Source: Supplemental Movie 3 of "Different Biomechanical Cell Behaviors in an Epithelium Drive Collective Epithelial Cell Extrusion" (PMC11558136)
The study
The authors mix epithelial cell lines with different mechanical properties in flat cultures, and test how raised levels of the polarity protein aPKCi (atypical protein kinase C iota) affect cell mechanics and how the two populations arrange themselves.

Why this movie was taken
It is the basic live recording of an untreated mixed monolayer. Most cells are wild-type MCF-10A (human mammary epithelial line); 10% are MDCKII (dog kidney epithelial line) carrying doxycycline-inducible GFP-aPKCi, grown together in MCF-10A medium. Filming starts one day after seeding. Single panel, phase contrast only: the GFP is not shown, so no colour identifies the cell type. The thin green strip at the right edge is not described and is probably not signal. One frame every 10 min; 359 frames, so about 60 h if none were dropped. No clock is printed. Scale bar 100 µm.

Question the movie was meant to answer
How do the positions, shapes and movements of the cells in this mixed monolayer change over time, if at all?

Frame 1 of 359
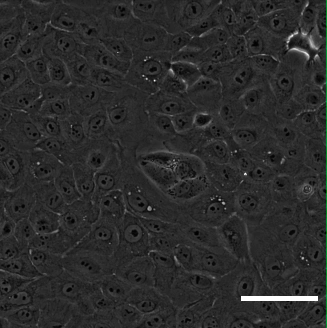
Two epithelia from different organs share one sheet here. MCF-10A mammary cells and the minority MDCKII kidney cells both adhere through cadherin junctions coupled to contractile actomyosin. A cell's shape and neighbours therefore depend on the balance between adhesion, cortical tension and crawling on the substrate. The MDCKII cells carry an inducible GFP-aPKCi transgene. How much of it they make here cannot be read, because GFP is not shown, so the movie reports how the two lines arrange themselves rather than what aPKCi does.

One day after seeding, the sheet is already confluent. Most cells are flat and spread, with clear oval nuclei, prominent nucleoli and faint, thin borders, as expected of MCF-10A. Near the centre, about four granular, vacuole-rich cells adhere in a compact island whose smooth, rounded outer edge suggests tension along the boundary with the surrounding cells. They are probably MDCKII, perhaps a small clone, but without GFP this rests on morphology. A lone, darker, elongated cell below and to one side has an irregular nucleus. It could be another MDCKII cell or an MCF-10A cell preparing to divide.

A few cells depart from the flat state: near the upper right, a thick, phase-bright body with spiky retraction fibres could be a cell rounding for division or one detaching, and a smaller one above the island is dark and compact. Their fate, and any movement or sorting, cannot be judged from one frame.

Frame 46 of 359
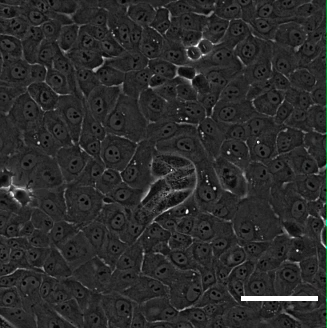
The putative MDCKII island doubles from four cells to eight by dividing, while staying cohesive within the moving MCF-10A sheet. It is broad and rounded at first, with four clear nuclei, then contracts and briefly trails a thin process. Over about 2 h its cells round up and split one after another: one shows a bar consistent with a metaphase plate and is two bodies 20 to 30 min later, and others become dark pairs across a bright cleft. Mitotic rounding therefore accounts for much of the thick, lumpy phase, although boundary contraction and squeezing by neighbours may add to it. The island ends as an elongated cluster drawn to a point at one end. Divisions this close in time suggest that its cells are a recent clone in step through the cell cycle.

The MCF-10A cells divide as well. Thick, bright cells at many sites show metaphase bars, pair up and flatten within about an hour, so most of these transient forms are mitoses. The lone elongated cell below the island also rounds and cleaves, and its probable daughters look like MCF-10A. The sheet becomes denser, more polygonal and more sharply bordered.

The whole sheet jumps once, about half an hour in, so time is probably missing there and 7.5 h is a minimum.

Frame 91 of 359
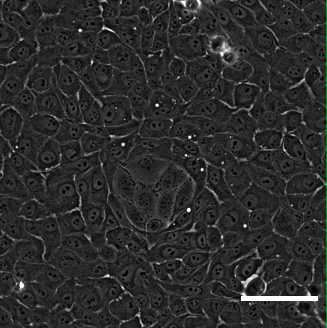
The putative MDCKII island recovers from its pinched shape and then spreads as a unit without gaining cells. Within about 70 min its pointed end is drawn in and the cluster becomes a rounded disc, which is what strong internal adhesion and tension along the boundary would produce. The eight cells left by the first round of divisions are already distinct as narrow wedges about 20 min in, and eight are still countable at the end. No mitosis appears in the island meanwhile, so these 7.5 h look like an interphase in which its cells grow and flatten.

For most of the period the island stays compact, briefly turning more angular, while it drifts about 20 µm to one side, in the same direction as part of the surrounding sheet, and its cells slide past and around one another. By now it is about 105 µm across, and its bright rim has largely faded, suggesting that its cells have flattened and the height step to the MCF-10A cells has shrunk.

No MCF-10A cell visibly enters the island. Several instead lie stretched along its lower edge, consistent with being deflected or compressed by it. Elsewhere, the MCF-10A cells keep shifting, with transient rounded pairs still suggesting divisions.

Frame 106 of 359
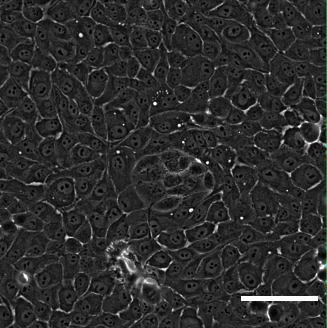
The putative MDCKII island enters a second round of near-synchronous divisions, which thickens and reshapes it. The rim on its upper right brightens first, where an island cell shows a metaphase bar and is two bodies 10 min later. Over the next 80 min cells at the top, centre, bottom and upper right round up in turn and most leave dark pairs or bright clefts, raising the count from eight to roughly a dozen. Rounded mitotic cells are tall and occupy less substrate, so division explains much of the contraction; higher tension across the group or compression by neighbours could add to it. The island ends as a smaller, lumpier oval, about 103 by 82 µm, displaced nearly 30 µm up and to the right.

The first round came about 11 h earlier, so most cells seem to have kept in step over one full cycle.

On the vacated lower-left side, flat cells, probably MCF-10A, fill the space without a gap, so the sheet stays continuous and the populations stay unmixed. Below and to the left of the island, a thick, bright mass with a ruffled, fringed edge has appeared above the sheet. It could be a blebbing or extruding cell, though loss from the sheet is not yet visible.

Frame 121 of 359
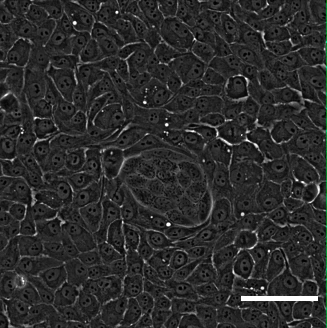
The putative MDCKII island completes its second doubling and spreads again over these 2.5 h. Three more of its cells round up in turn, on the right, at the lower-left margin and on the left. Each shows a bar consistent with a metaphase plate and, within about 10 to 30 min, two bodies across a bright cleft, which then flatten into the island. With the earlier splits, nearly all of the eight cells have now divided once within about 4 h, and about sixteen are present.

As the daughters flatten into a close-packed granular mosaic, the group extends down and to the right, growing from about 80 to 100 µm in its shorter dimension. Re-spreading after mitosis would by itself enlarge the footprint. Its lower-right edge becomes a smooth, bright arc, suggesting a tensed boundary where the island stands higher than its neighbours. MCF-10A cells curve along this edge and do not enter, consistent with being pushed aside.

The fringed, bright mass to the lower left compacts, blurs after about 2 h and is gone by the end, leaving intact flat cells beneath. It probably lay on top of the sheet as an already extruded cell before detaching.

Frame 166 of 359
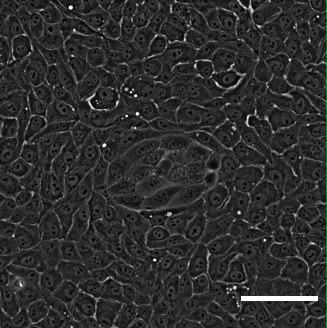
The putative MDCKII island keeps growing as one cohesive patch while its long axis turns. It lengthens from roughly 120 to 145 µm, and an axis that ran obliquely down to the right swings to nearly horizontal within about 2.5 h, then tilts slightly upward. Its inner cells turn the same way by about 20° over the first 5 h, so slow collective rotation contributes, together with extension at one front and retraction elsewhere. The bright, tall margin shifts from lower right to upper right over the same period.

Sixteen cells can still be counted midway, with no clear mitosis in the island until late, so the early growth is spreading by cells between divisions. Cells on the left and lower sides flatten, showing clear nuclei and a faint rim, while those on the right stay small, granular and packed. In the last 40 min a cell at the right margin shows a metaphase bar and becomes two dark daughters, perhaps opening another round about 11 h after the last.

MCF-10A cells still curve around the island without visibly entering. To its left, one divides, and a bright, round body appears over it within a single 10 min step, stays for about 2 h and leaves intact cells beneath. It is probably a loose, already shed cell that settled there.

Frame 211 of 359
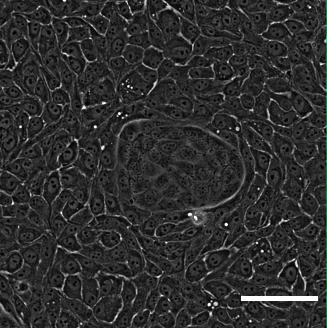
The putative MDCKII island now grows into a dense, rounded epithelial patch through a third round of divisions. Over the first 4 h, dark, rounded cells and metaphase bars appear at several sites: on the right, along the upper-left margin, then the lower edge, then as a tight pair with a bright cleft inside the left side, which is cytokinesis. Cells flatten back into the group afterwards, and by the end roughly 30 small cells occupy about 165 by 118 µm, against 16 in about 145 by 100 µm before. Number rises faster than area, so the cells have become more crowded. The earlier split between flat and packed cells has largely disappeared.

Most of the expansion is over by about 5 h. The pointed, uneven outline becomes a smooth, nearly continuous bright rim, consistent with a raised edge under shared actomyosin tension, though tension is not measured here. Cells inside still slide past one another after the divisions end, so the patch remains fluid within its rim.

MCF-10A cells yield space, lying elongated along the right and lower edges without visibly entering. A bright, granular body appears beside the lower edge within 10 min and stays. Because no cell there was seen to deteriorate first, it is probably a shed cell or debris that settled onto the sheet.

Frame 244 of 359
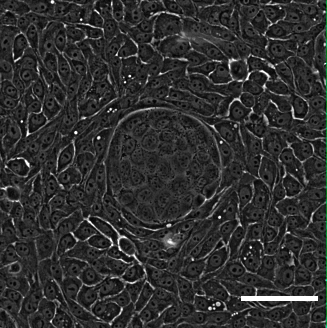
The putative MDCKII island swirls inside its rim as it rounds into an almost circular disc. In the first 2.5 h the inner cells turn together clockwise by roughly 40°, those in the lower half sweeping tens of micrometres along the margin, while the surrounding MCF-10A cells barely rotate. Island cells therefore crawl and slip past each other and past their neighbours even though the group stays intact. The turning then slows and partly reverses.

The outline goes from about 165 by 120 µm to 152 by 158 µm, so it mostly changes shape, with less than a fifth more area. The right end draws in while the upper and lower margins advance. Strong internal adhesion and boundary tension would favour such a minimal contact line, and the swirl may help cells rearrange towards it; uneven pushing by neighbours could contribute.

Inside, cells settle into a more regular cobblestone. Late on, a dark cell with a bright cleft appears in the island's interior and has flattened within 50 min, probably a division. A notch in the right edge smooths out over the same period, and two dark, rounded cells now sit at the lower-right margin, probably sisters.

MCF-10A cells align tangentially around much of the disc without visibly entering. The bright granular body separates from the rim by about 20 µm, so it probably lies on the surrounding sheet.

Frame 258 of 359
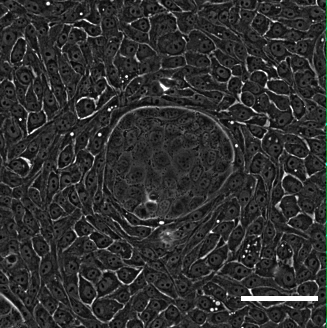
The putative MDCKII island loses its near-circular form by advancing on one side as a fourth round of divisions gathers. Over these 2 h 20 min its right margin moves outward by about 15-20 µm, widening the group to roughly 165 µm while its height falls to about 149 µm, and the lower-right edge flattens into a long oblique side. The circle was therefore a passing state: spreading, crowding or crawling can still locally overcome boundary tension. MCF-10A cells on the right are displaced with the margin and lie along it, without visibly entering.

The dark cells at the lower-right margin merge into the flat mosaic within about 50 min, fitting sisters re-flattening after division. A cell at the upper-left margin then rounds and appears to split, and in the interior another becomes a dark pair across a bright cleft about 20 min after first darkening. Late on, two rounded cells with a bright junction form near the lower-left margin, probably a third. These divisions lie away from the advancing right margin, so they do not by themselves explain its direction.

A second smooth, bright arc becomes clear in the lower-left corner of the field, with neighbouring cells aligned along it. It is probably the rim of another MDCKII island, expanding or drifting closer.

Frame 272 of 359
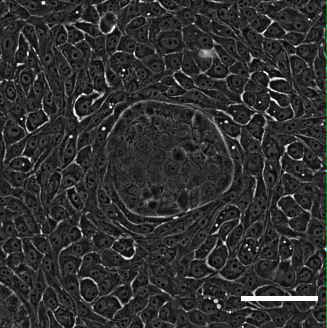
The putative MDCKII island is in the thick of its fourth round of divisions while barely expanding. At the lower edge, the upper interior, the left interior, and the upper-left, upper and upper-right margins, rounded cells give way within about 20 min to dark pairs or cells split by bright clefts, which largely flatten back over the next 20 min. At least six such sites appear in just over an hour. The lower-left pair also re-flattens, as daughters would. By the end, new dark cells dot the upper margin, right interior and lower part, most probably in mitosis.

This round follows the last by some 14 h or more and is spread over a longer time than the earlier ones, so the cells are slipping out of step or some are slowing.

The island still measures about 165 by 150 µm, so its cells are packing more tightly and perhaps growing taller; the nuclei are harder to resolve. The surrounding MCF-10A cells stay wrapped around the rim without visibly entering. The granular body below is gone late on, fitting loose material that lifted off.

The patch at the lower-left corner advances slightly and now shows the same granular mosaic, strengthening its identification as a second MDCKII island.

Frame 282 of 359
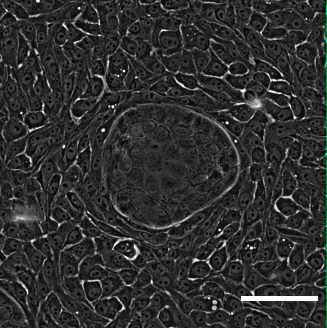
Dividing cells in both populations keep adding to the sheet, and the putative MDCKII island spreads again. The dark cells from the last burst flatten within about 20 to 30 min into a mosaic with clear nuclei, so the taller packing I suggested earlier was at most brief.

Just outside the right rim, an MCF-10A cell rounds up, splits across a bright cleft and re-flattens as two daughters within about 50 min. They separate parallel to the rim, perhaps because the cell was already stretched that way. Near the island's right margin, another cell rounds, shows a bar consistent with a metaphase plate, then becomes a dark pair with a bright cleft 20 min later, continuing the fourth round.

The island reaches about 175 by 160 µm, mainly by advancing downward and to the right, and becomes egg-shaped. Division pressure or re-spreading of the many new daughters could drive this, as could crawling. MCF-10A cells still curve around it without visibly entering. To the upper right, a bright granular body appears on them between one frame and the next, so it more probably settled from above than arose from a cell dying in place.

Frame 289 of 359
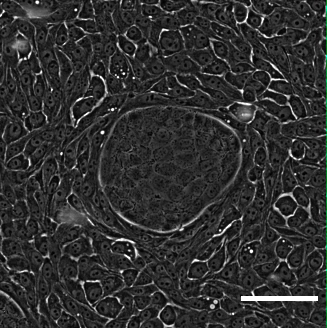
The putative MDCKII island now spreads mainly to its left and downward, growing from about 175 to 183 µm wide while its height stays near 160 µm. Its flattened left side bulges into a smooth arc, while the lower-right edge becomes slightly indented. Different parts of the margin thus take turns advancing, as local division, crawling or changing resistance from neighbours could allow. MCF-10A cells remain stretched along the rim without visibly entering.

The mitotic pair near the right margin flattens back within about 20 min. On the left side of the island, dark pairs with bright clefts then form at about three places within 40 min and blend into the mosaic by the end, a small cluster of divisions. It lies on the advancing side, but that does not show it caused the advance.

An MCF-10A cell to the upper right of the island rounds, becomes two daughters about 20 min later, and re-flattens. Nearby, the bright granular body shifts nearly 20 µm and becomes a blurred, rounded mass over an intact cell, so it is probably loosely attached above the sheet.

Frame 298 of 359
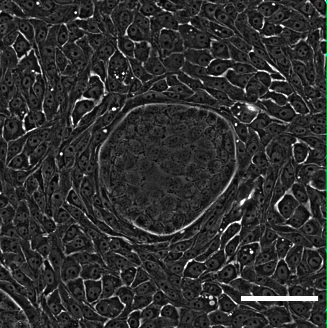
The putative MDCKII island becomes rounder again, as boundary tension would favour, while the MCF-10A sheet keeps dividing around it. Over these 90 min the right margin draws in by roughly 5 µm while the upper and lower margins advance. The outline goes from about 185 by 160 to 180 by 170 µm, and the lower-right indentation straightens. Cell borders in the island's centre become harder to resolve, perhaps because cells are taller or slightly lifted from the focal plane.

Three MCF-10A cells appear to divide, to the lower left, to the upper left and just outside the lower-right rim. The last rounds up and then splits across a bright cleft within about 20 min. Its daughters seem to separate away from the rim rather than along it, so the rim-parallel division noted earlier need not be a rule. Neighbours still wrap the island without visibly entering.

The granular body to the upper right stays bright and compact over a nucleated cell, without clearly detaching.

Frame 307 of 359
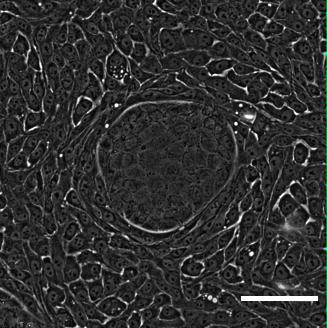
The putative MDCKII island has nearly stopped expanding but keeps dividing and remodelling its edge. Over these 90 min it holds about 180 by 170 µm and shifts upward by only 3-4 µm, so its margin is close to balance with the surrounding sheet. In its right interior a small bright, contracted cell appears, becomes a dark pair with a bright cleft about 20 min later, and blends into the mosaic within another 20 min, probably a division absorbed without visible growth.

The bright rim fades progressively at the upper right, and partly along the lower right, without the outline bulging there. The height step to the MCF-10A cells has probably shrunk locally, through island cells flattening or neighbours thickening. This does not show that boundary tension is lost. Borders in the island's centre are clearer again, so their earlier blurring was temporary.

MCF-10A cells still lie along the rim without visibly entering. The bright cleft outside the lower-right rim disappears within an hour, fitting daughters that re-spread after division. The granular body at upper right persists.

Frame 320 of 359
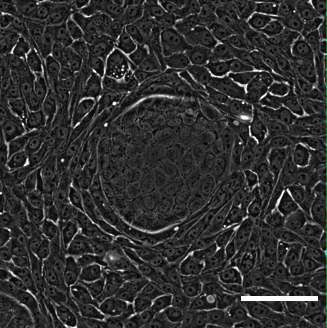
The putative MDCKII island comes closer to a circle again by redistributing its margin rather than growing. Over these 2 h 10 min its right side draws in and its upper edge advances, each by about 7 µm, taking the outline from about 180 by 170 to 175 by 177 µm. Boundary tension could drive this, though crawling and uneven pressure from neighbours could too.

The right rim fades gradually until it is barely visible, while nuclei and borders beside it sharpen, so island cells there have probably flattened. The upper rim instead brightens, suggesting a steeper step. Height thus varies around the margin while the populations stay visibly unmixed.

Deep inside the island, a dark, bright-edged cell appears, becomes two dark bodies across a bright cleft about 20 min later and is reabsorbed into the mosaic, a division. A second island cell, just beneath the upper rim, shows dark bars like separating chromosomes at the same time. Directly outside that rim a stretched MCF-10A cell rounds, shows a central bar and re-flattens within about 40 min, and another to the island's left rounds and splits across a bright cleft. Both populations therefore still divide, though in the island only here and there. At the lower-left corner, the second island shows clearer nuclei and appears to draw back slightly.

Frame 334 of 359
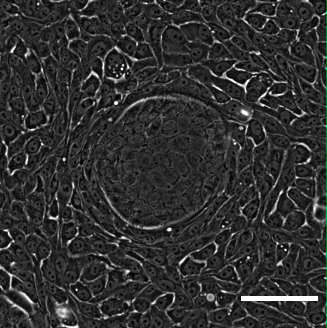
The mixed sheet keeps adding cells in both populations, while the putative MDCKII island has almost stopped growing. In the MCF-10A sheet well to the right of the island, a cell rounds up, becomes a dark pair across a bright cleft about 20 min later, then flattens into two neighbours. Closer to the lower-right rim, another rounds with a central bar consistent with a metaphase plate, looks split 20 min later, and has re-flattened within a further 30 min. A third rounds briefly against the lower-left rim, probably also in mitosis.

At the island's right margin, a dark cell with a bright spot appears and blends back within about 50 min, a possible division. The island nonetheless stays near 175 µm across, its lower margin drawing in by about 4 µm. New cells are therefore probably accommodated by tighter packing, though unseen cell loss is possible. The upper rim dims but becomes more continuous toward the upper right, suggesting a more even height step. MCF-10A cells still wrap the rim without visibly entering.

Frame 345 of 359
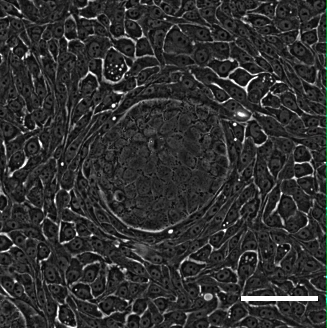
The putative MDCKII island shifts height around its rim while barely growing, and both populations keep dividing. It stays near 175 µm across, moving downward by about 4 µm as its upper edge flattens. The right rim, almost invisible earlier, returns as a crisp arc within about 70 min, while the upper rim dims overall. The earlier fading was therefore reversible, consistent with local cell height changing rather than lasting loss of the boundary.

At the right margin, in the upper interior and in the left interior, dark cells pair across bright clefts and blend back within 30 to 50 min, probably three divisions close together. Late on, a cell near the lower-left rim rounds into a bright-edged ring with a dark bar inside it, which fits mitosis better than a vacuole or a dying cell. Division therefore continues without matching expansion, so new cells are probably packed more tightly.

To the island's lower left, a stretched MCF-10A cell thickens, shows a central bar, then splits across a bright cleft about 30 min after it began to thicken. Its daughters separate along the original long axis, as expected when elongation orients the spindle. MCF-10A cells still wrap the island without visibly entering.

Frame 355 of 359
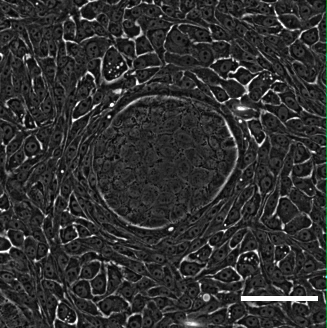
The putative MDCKII island spreads again, mostly to the right, so its near-balance with the surrounding sheet was temporary. Over these 100 min the right margin advances by roughly 10 µm and the upper edge by about 5 µm, while the lower edge draws in slightly. The rim becomes brighter and more continuous, especially on the right, suggesting that the margin stands taller as it advances. Crawling or pressure from internal divisions could drive this.

In the upper interior, a dark cell gains a bright cleft within 20 min and blends into the mosaic 20 to 30 min later, probably a division. The ring-like cell near the lower-left rim becomes two dark, rounded bodies within 10 to 20 min, and these flatten into the mosaic over the next 50 min without leaving a gap. It was therefore dividing rather than dying.

To the upper right of the island, an elongated MCF-10A cell thickens, splits across a bright cleft and re-flattens within about an hour, its daughters roughly parallel to the rim. MCF-10A cells still wrap the island without visibly entering.

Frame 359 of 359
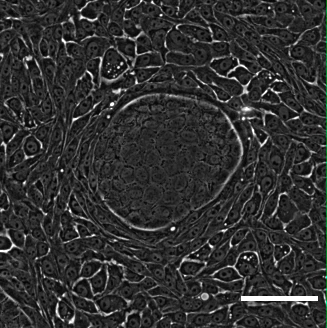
The putative MDCKII island keeps spreading to the right and its boundary recovers quickly from a local dent. Over these 40 min its right margin advances by about 6 µm. Early on, the upper-right rim buckles inward as an MCF-10A cell just outside it thickens and darkens. The rim is a smooth, bright arc again within about 20 min of the dent peaking, as an edge under tension would be. That neighbour may be in mitosis, but I see no clear daughters. Inside, cell outlines and nuclei become clearer toward the lower left, so cells there have probably flattened slightly. The second island's bright edge becomes more distinct at the lower-left corner.

Over the whole movie, about four cells become a raised patch roughly 190 by 175 µm, mostly through successive rounds of division, with no visible exchange with the MCF-10A cells wrapped around it. Since no scattered cells were seen gathering, segregation here looks maintained by cohesion as the group proliferates. Which mechanical difference keeps the two lines apart is not shown.

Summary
MCF-10A and MDCKII cells share a continuous sheet in which adhesion, cortical tension, crawling and division set each cell's shape and neighbours. At 0 h, about four granular cells, probably MDCKII, form a compact island. It grows by near-synchronous rounds of division, at about 5–7, 16–20 and 27–32 h: four cells become eight, about sixteen, then roughly 30 by 35 h. A fourth, more drawn-out round runs from about 41 to 48 h. The island thickens and becomes lumpy as its cells round up for mitosis, then spreads between rounds.

From 35 to 37.5 h its inner cells swirl together by about 40°, while the outline rounds; it is nearly circular by 40.5 h, as boundary tension would favour. One-sided advances at about 43 h and later show that this balance shifts. Expansion slows from about 50 to 57 h, then resumes to the right, and the island ends about 190 by 175 µm across. MCF-10A cells also divide and become denser, and they wrap the island in elongated layers without visibly entering. Tension and adhesion were not measured. Some time is probably missing about half an hour in, so elapsed times are minimum values.

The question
The movie answers the question largely for this one island. Positions and shapes clearly change: a small, angular group becomes a large, smooth-edged cobblestone patch, and neighbouring MCF-10A cells become stretched around it (frames 1, 166, 272 and 359). Movement within the island includes collective reshaping, with margins advancing or retracting in turn (frames 106–166, 258 and 289), and a transient swirl that the surrounding sheet does not share (frames 211–226).

The two populations stay visibly unmixed, but the island already exists in frame 1. The movie therefore shows separation being maintained and enlarged by division, without showing scattered cells sorting together. Identity rests on morphology. One field cannot show how typical this is, although the study's recording with 20% MDCKII also shows several compact islands growing and rounding. With no GFP channel and no comparison of aPKCi levels, it cannot test raised aPKCi.

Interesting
1. MCF-10A cells form several thin, tangential layers around the island, clear by frame 272 and absent in frame 1. The island may compress them, or they may align and confine it. The alignment is certain, its cause is not. Traction microscopy and laser cuts in either population could separate these.

2. The rim fades and returns locally, for example on the right (faint in frame 320, bright in 359). Margin height probably fluctuates as tension or crowding changes; I am moderately sure, since focus could contribute. Confocal side views with labelled myosin and membranes would test this.

3. The first three rounds of division come about 11–12 h apart, and the fourth starts later and is more spread out. The early synchrony fits a small clone, and the loss of synchrony fits cycle times that vary, or slow with crowding. In tracked MDCK lineages, cycles ranged from 3.5 to 48.3 h (PMC6478688), so this pace is plausible. I am confident of the first three doublings; later counts are too crowded to trust. Nuclear-labelled MDCKII cells, tracked by lineage, would show whether slowing begins at the crowded centre.

